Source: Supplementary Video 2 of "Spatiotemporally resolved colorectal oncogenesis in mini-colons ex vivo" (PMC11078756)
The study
The authors grow mouse colon cells as a single-layered epithelial tube inside a laser-patterned collagen/Matrigel hydrogel in a microfluidic chip. Blue light plus doxycycline switches on Cre recombinase (OptoCre) in a small fraction of cells, mutating cancer genes, and the tissue is then followed in culture.

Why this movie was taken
It follows one mini-colon live, starting about 5 days after recombination was triggered. The view appears to be bright-field (grey), with no marker colour visible in the frame checked. The cells also carry a DsRed-to-GFP Cre reporter, which does not appear to be displayed. The genotype is not stated for this movie; the main line is AKP (Apc and Trp53 loss, Kras G12D). Single panel after an opening title card: a horizontal central lumen with crypt-shaped side pockets above and below. The time-lapse lasts 36 h; the clock at top left appears to be hours:minutes. Frame interval and scale are not given. The picture fades to dark at the end.

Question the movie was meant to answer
Does the epithelium of the crypts and lumen change in shape or thickness over this period and, if so, where and when?

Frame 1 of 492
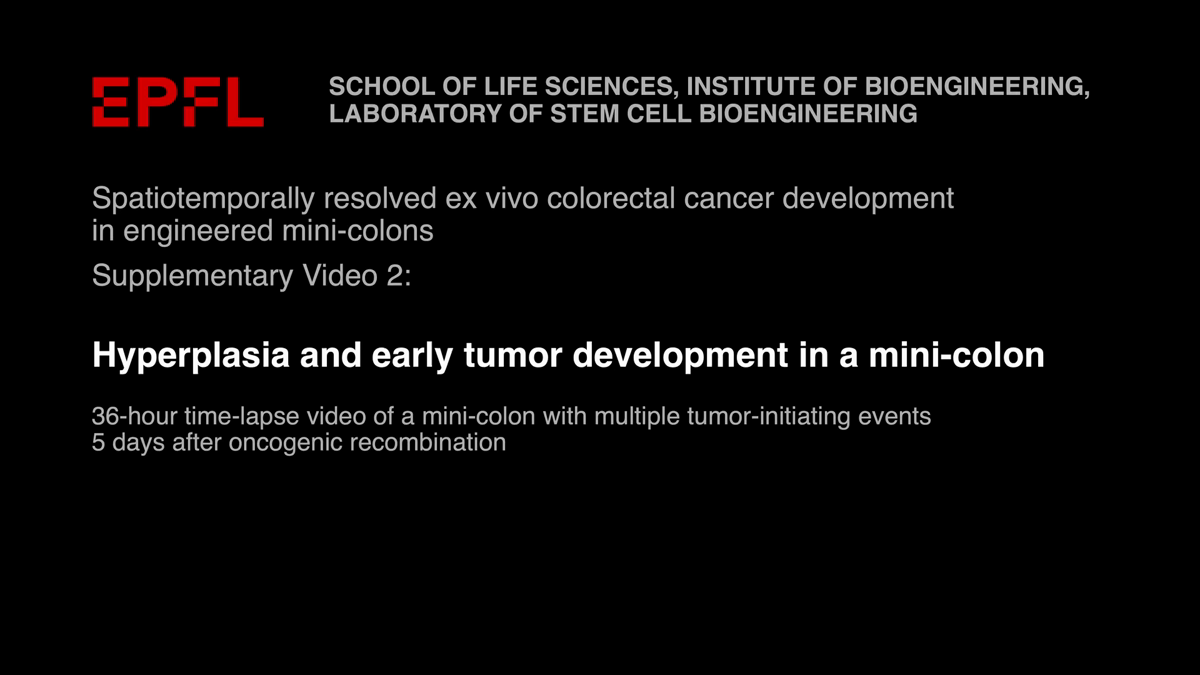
The mini-colon is a single-layered tube of mouse colon epithelium, its basal side against a collagen/Matrigel gel and its apical side facing a central lumen with crypt-shaped pockets. In colon, stem and progenitor cells divide at the crypt base under Wnt signalling, and their daughters move toward the lumen, differentiate and are shed, so gain and loss balance and the sheet stays one cell thick. The engineered crypts are meant to reproduce that layout.

OptoCre breaks this balance in a few cells. If this is the AKP line, Apc loss keeps β-catenin active without a Wnt cue, Kras G12D sustains growth signalling, and Trp53 loss weakens arrest and death after damage. Mutant cells should then outproduce shedding, and the test is whether the wall thickens, folds or fills the lumen, and whether this begins in crypts or along the main tube.

No tissue is visible yet: the opening card only says that the mini-colon carries multiple tumour-initiating events, 5 days after recombination, and is followed for 36 h. Its heading names hyperplasia and early tumour development, which is the authors' reading, still to be checked. Mutant clones have probably already divided several times, so the first tissue view may not be a healthy baseline.

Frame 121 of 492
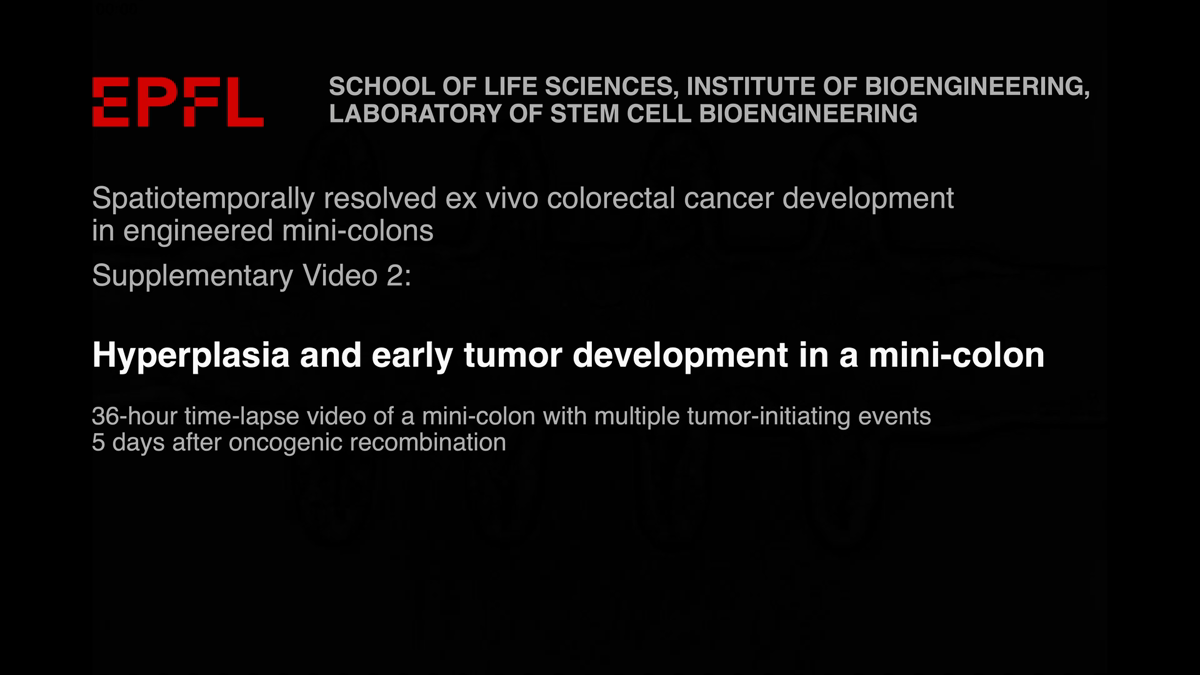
The mini-colon gives no evidence of change yet, because culture time stands at 00:00 and the opening card still covers it. Its epithelium is only starting to fade in, as a very faint outline of four crypts on each side of the main tube, roughly facing each other. The crypts and the tube between them can therefore be told apart at the start, so whatever the mutant clones have done in five days has not erased the patterned layout.

The outline is too dim to show wall thickness, cell shape or shed cells in the lumen, so it cannot say whether the sheet is still one cell thick. The gel probably helps hold this shape, so an intact outline could still hide early crowding of the epithelium. The first fully visible frame has to serve as the baseline.

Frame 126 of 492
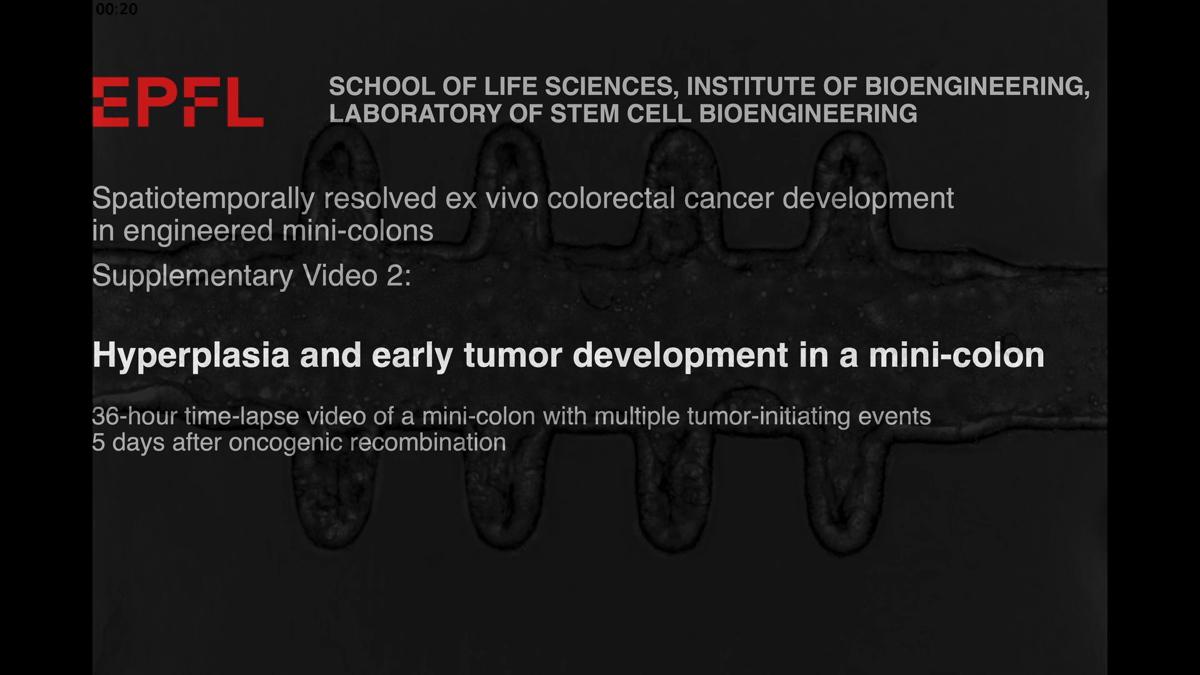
The mini-colon does not visibly change over the first 20 minutes of culture time, as expected when an epithelial cell cycle takes many hours; the tissue only becomes clearer as the card fades. Its epithelium can now be partly read. A distinct wall lines each crypt, around a lumen that is slit-like in some and wider or partly filled in others, and crypts and main tube still join in the patterned layout.

The tube wall is not uniform, though. Between the two rightmost lower crypts the epithelium already bows into the lumen as a low dome, and it looks raised or thickened near the left end of the lower wall and beyond the last upper crypt. These sites are present from the first legible views, so they arose before filming. They could be mutant clones crowding the sheet, but a fold or lifting from the gel would look similar without the reporter. Sustained growth would favour hyperplasia. Remaining text still hides parts of the wall.

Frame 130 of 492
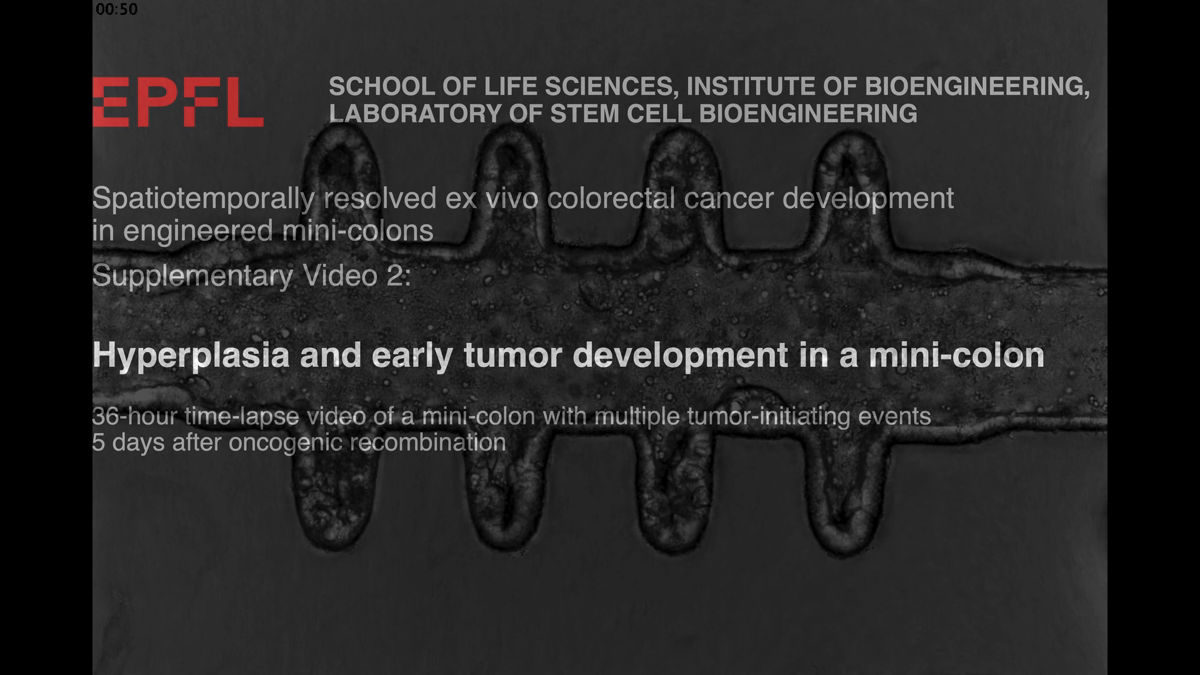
The mini-colon holds its shape from 00:20 to 00:50, with the walls, crypts and lower-wall dome all in place. Half an hour is short for growth to show, so this still serves as baseline.

The clearer view shows that the crypts already differ. The fourth crypt of each row keeps an even wall around an open lumen. The third upper and first lower crypts instead hold rounded, granular bodies that obscure theirs. These could be shed or dying cells trapped in a blind pocket, or cells crowding inward from a mutant clone; bright-field cannot separate the two.

The upper tube wall before the first crypt also looks thickened, bulging slightly toward the gel. Small round bodies dotted over the main tube are probably shed cells, though some may belong to epithelium above or below focus. Possible early lesions therefore lie in both tube and crypts.

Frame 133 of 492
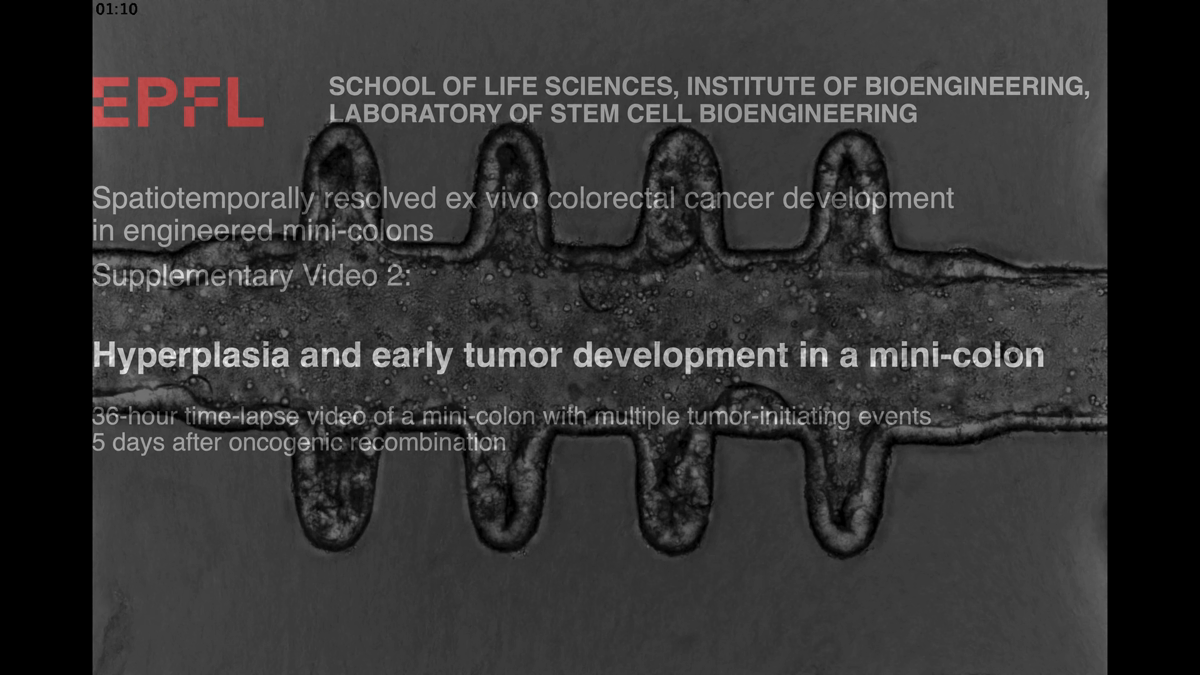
The mini-colon again shows no measurable change in form between 00:50 and 01:10: the crypts, the lower-wall dome and the thickened stretches keep their outlines. Twenty minutes is a small part of a cell cycle, so stability here says nothing yet about whether the mutant clones are expanding.

As the tissue clears, the raised epithelium at the left end of the lower wall looks like a thick, pale layer that slopes down to the thinner sheet, with a thin, blister-like outline at its edge. This would fit a patch of taller or more crowded cells beside a thinner sheet, but a wall tilted out of focus could look similar, and the thin outline could be a small pocket of fluid. A second curved outline lies over the main tube below the gap between the second and third upper crypts; it may be a small cyst or a bulge of out-of-plane epithelium.

Irregular contents are also visible in the second and third lower crypts, so crowding or retained debris is more widespread than I noted.

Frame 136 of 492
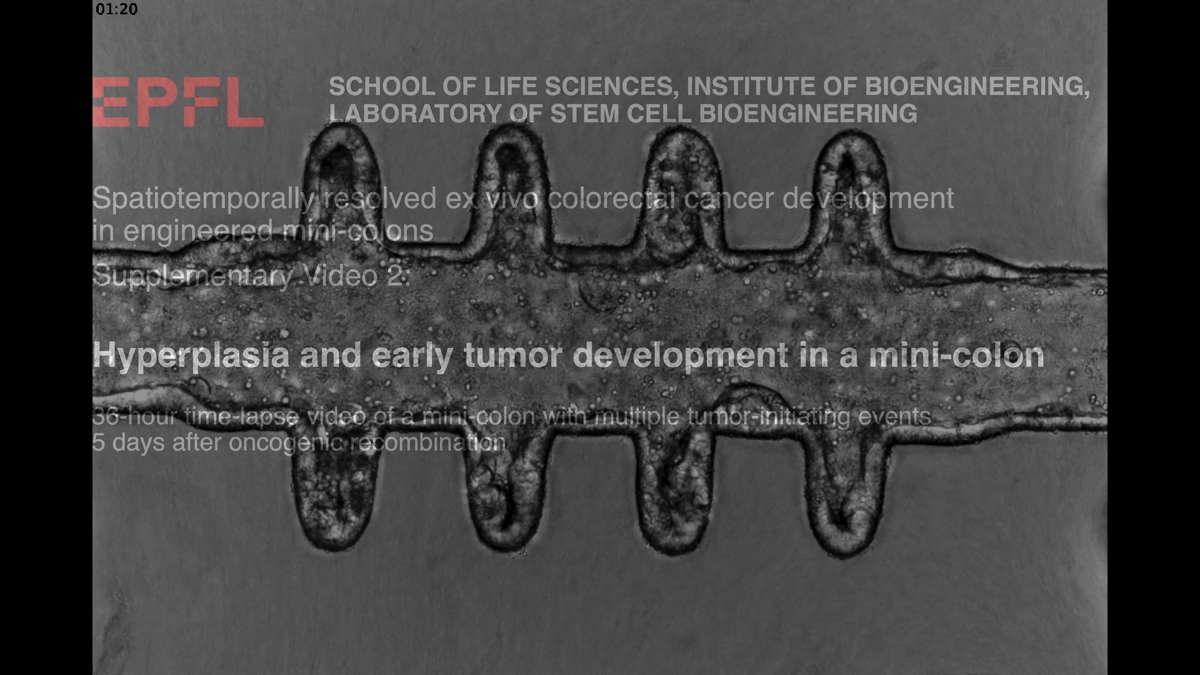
The mini-colon keeps its form between 01:10 and 01:20, with no crypt, dome or thickened stretch growing or shrinking. Ten minutes is too short for proliferation to reshape the wall, but this stability also shows no sudden contraction or collapse of the sheet.

The clearer view helps interpret the existing lesions. Beneath the dome between the third and fourth lower crypts, the gel-facing outline stays nearly flat while a thin arc rises into the lumen, so the extra volume lies on the luminal side. Cells piling up from a mutant clone would do this, as would a sheet lifted by fluid beneath it; the thin arc makes lifting a serious alternative. By contrast, the thickened upper wall beyond the last crypt also bows slightly toward the gel.

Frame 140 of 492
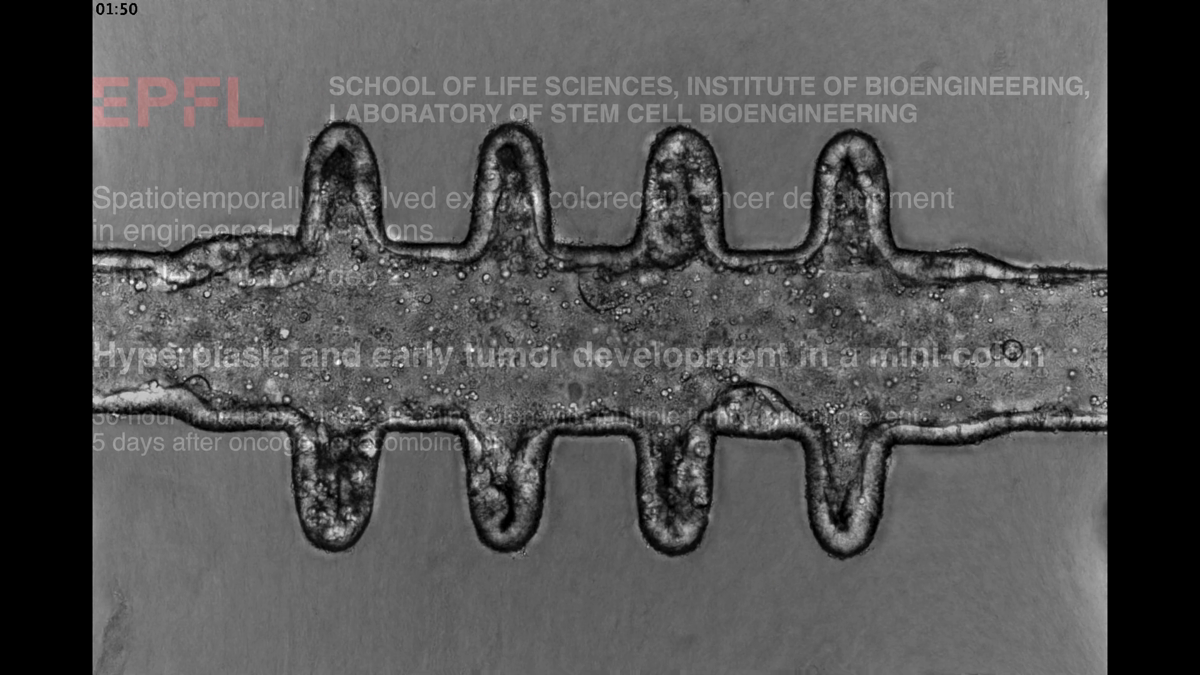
The mini-colon holds its form from 01:20 to 01:50: no lesion advances into the lumen or the gel, and no crypt widens. Any division by mutant cells is still too little to reshape the wall.

The thickened upper wall before the first crypt is now the strongest candidate for true cell excess. Its tissue is mottled and several times deeper than the thin wall beside it, with an uneven luminal edge and a slight bulge into the gel. Crowded or stacked cells would produce this, whereas simple lifting by fluid should leave a clearer space. Small round bodies lie along its luminal edge and may be cells it has shed. The first upper crypt next to it keeps an even wall, so this thickening seems largely confined to the tube.

The raised layer at the left end of the lower wall differs: it is pale and almost featureless beneath a thin luminal line, so fluid under a lifted sheet is as plausible there as tall cells.

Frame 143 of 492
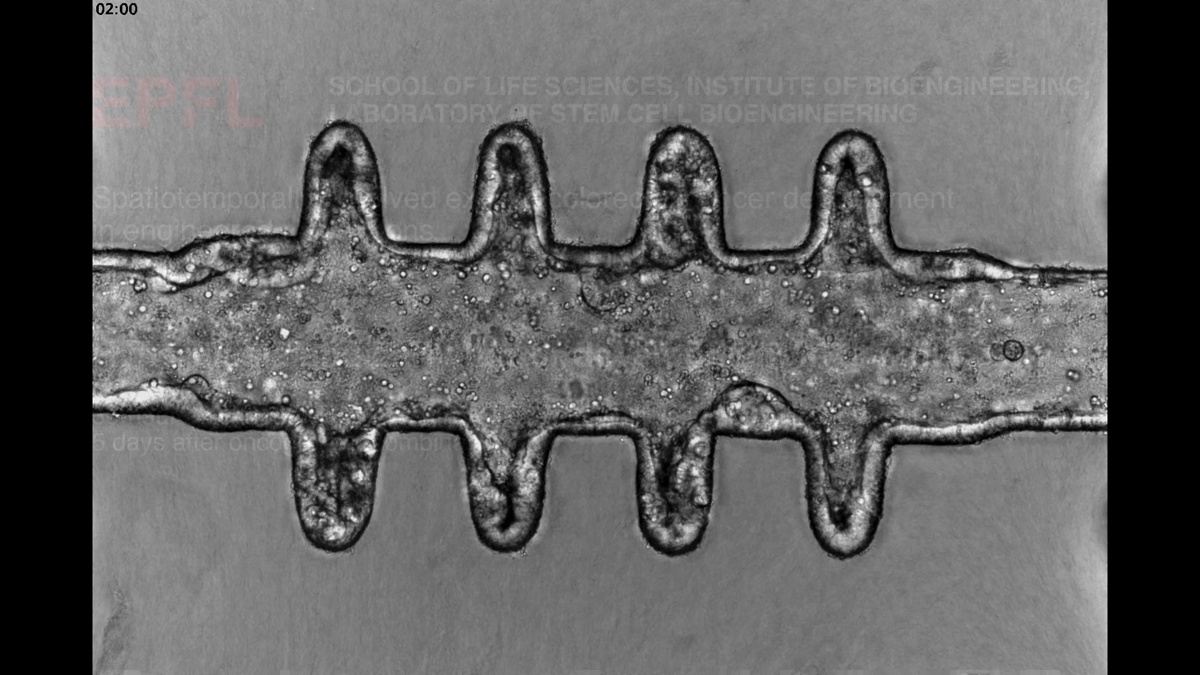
The mini-colon does not measurably change shape between 01:50 and 02:00. The crypts, the lower-wall dome and the thickened stretches keep their outlines, so the tissue is stable at about two hours, still well within a typical epithelial cell cycle.

With the lettering fading, the thickened upper wall before the first crypt looks less like one solid mass. Its luminal side has a dark, oblique contour, and a paler lobe overlaps it toward the crypt mouth. Crowded mutant cells could make the sheet buckle into such lobes, but a sheet folded or detached for mechanical reasons could look the same. My claim of true cell excess there should therefore be softened.

Many of the round bodies over the main tube, including a bright one below the first upper crypt, stay in place over these ten minutes. They are probably shed cells resting on the epithelium rather than being carried away by flow, so their number could later help track cell loss.

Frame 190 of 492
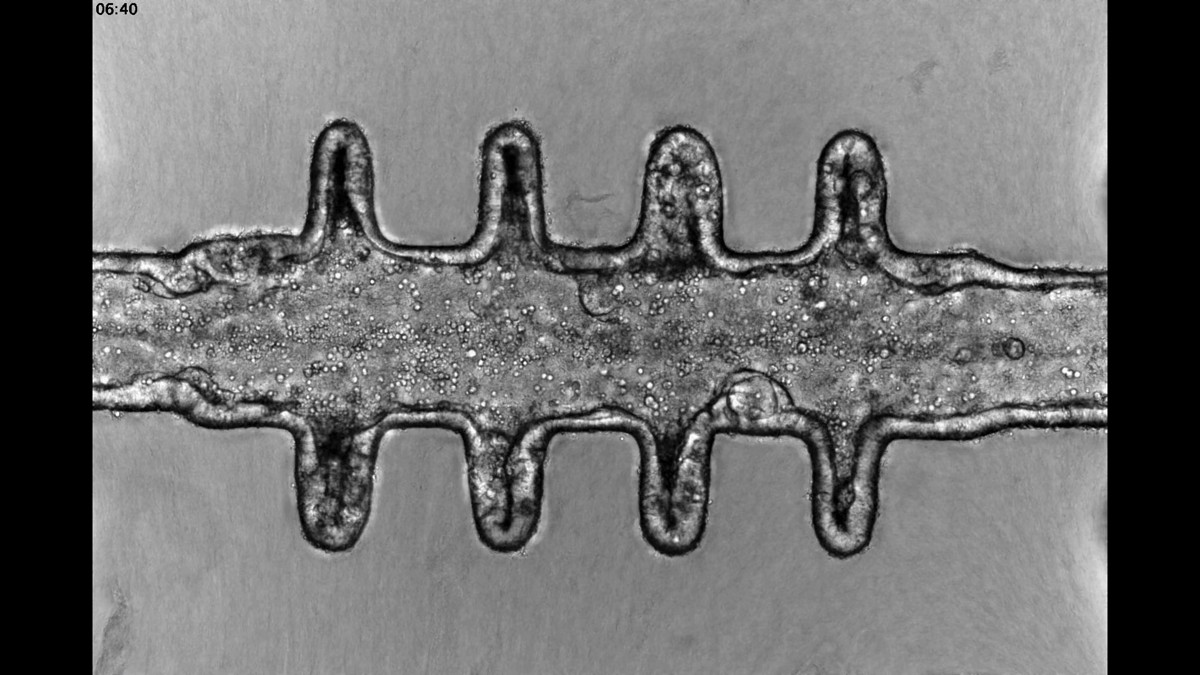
The mini-colon is now remodelling: its crypts and main tube narrow together while the thin tube wall between most crypts stays even. From soon after 02:00 the gel-facing outlines move inward. By 06:40 the first and second upper and the fourth lower crypts have lost about 17% of their width, the fourth upper about 9% and the other lower crypts 6–8%, and lumens close toward slits; the tube loses about 4%. Crypt length does not change. Inward movement on nearly all sides fits contraction or lumen deflation better than local wall thickening; in intestinal organoids, losing lumen volume is enough to close crypts quickly (PMC11999871). The third upper crypt, full of rounded bodies, does not narrow.

The lower-wall dome pushes slightly further into the lumen, and one large rounded compartment sharpens inside it from about 04:30. A secreting cyst within a folded or crowded mutant clone could do this. The tube wall beyond the fourth upper crypt also extends further into the lumen.

Small round bodies accumulate, faster after about four hours and densest along the midline, to nearly twice their number at 02:20, probably because cells are shed faster than they are cleared.

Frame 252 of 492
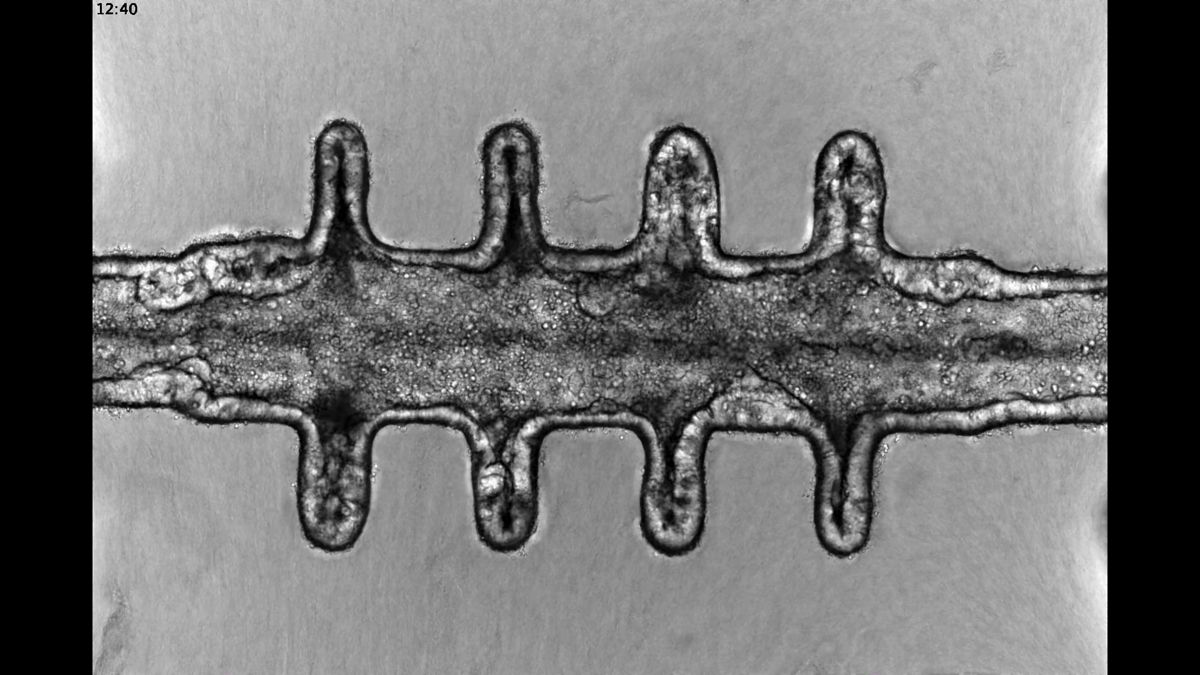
The mini-colon remodels unevenly: existing lesions along the tube become more cellular while the thin wall between most crypts stays even. The thickened upper wall before the first crypt resolves into rounded, granular lobes from about 08:40, and the raised lower wall opposite and the upper wall beyond the last crypt also become mottled. That texture favours crowded cells over fluid beneath a lifted sheet, although folding could contribute.

The lower-wall dome loses its large round compartment between about 07:50 and 09:20, then becomes a broad, peaked, granular mass. The compartment was therefore probably fluid-filled and drained or collapsed.

The crypts keep narrowing, most in the first ten hours or so: the first two upper crypts lose a further 12–15% of their width, and the second, third and fourth lower crypts 11–12%, again without shortening. The fourth upper crypt stops narrowing and fills with granular bodies, and the second lower one gains a bright, rounded cluster near its neck. These contents could be mutant outgrowth or trapped dying cells, and filling may resist further closure.

Small round bodies steadily crowd the main tube, consistent with shedding outpacing clearance.

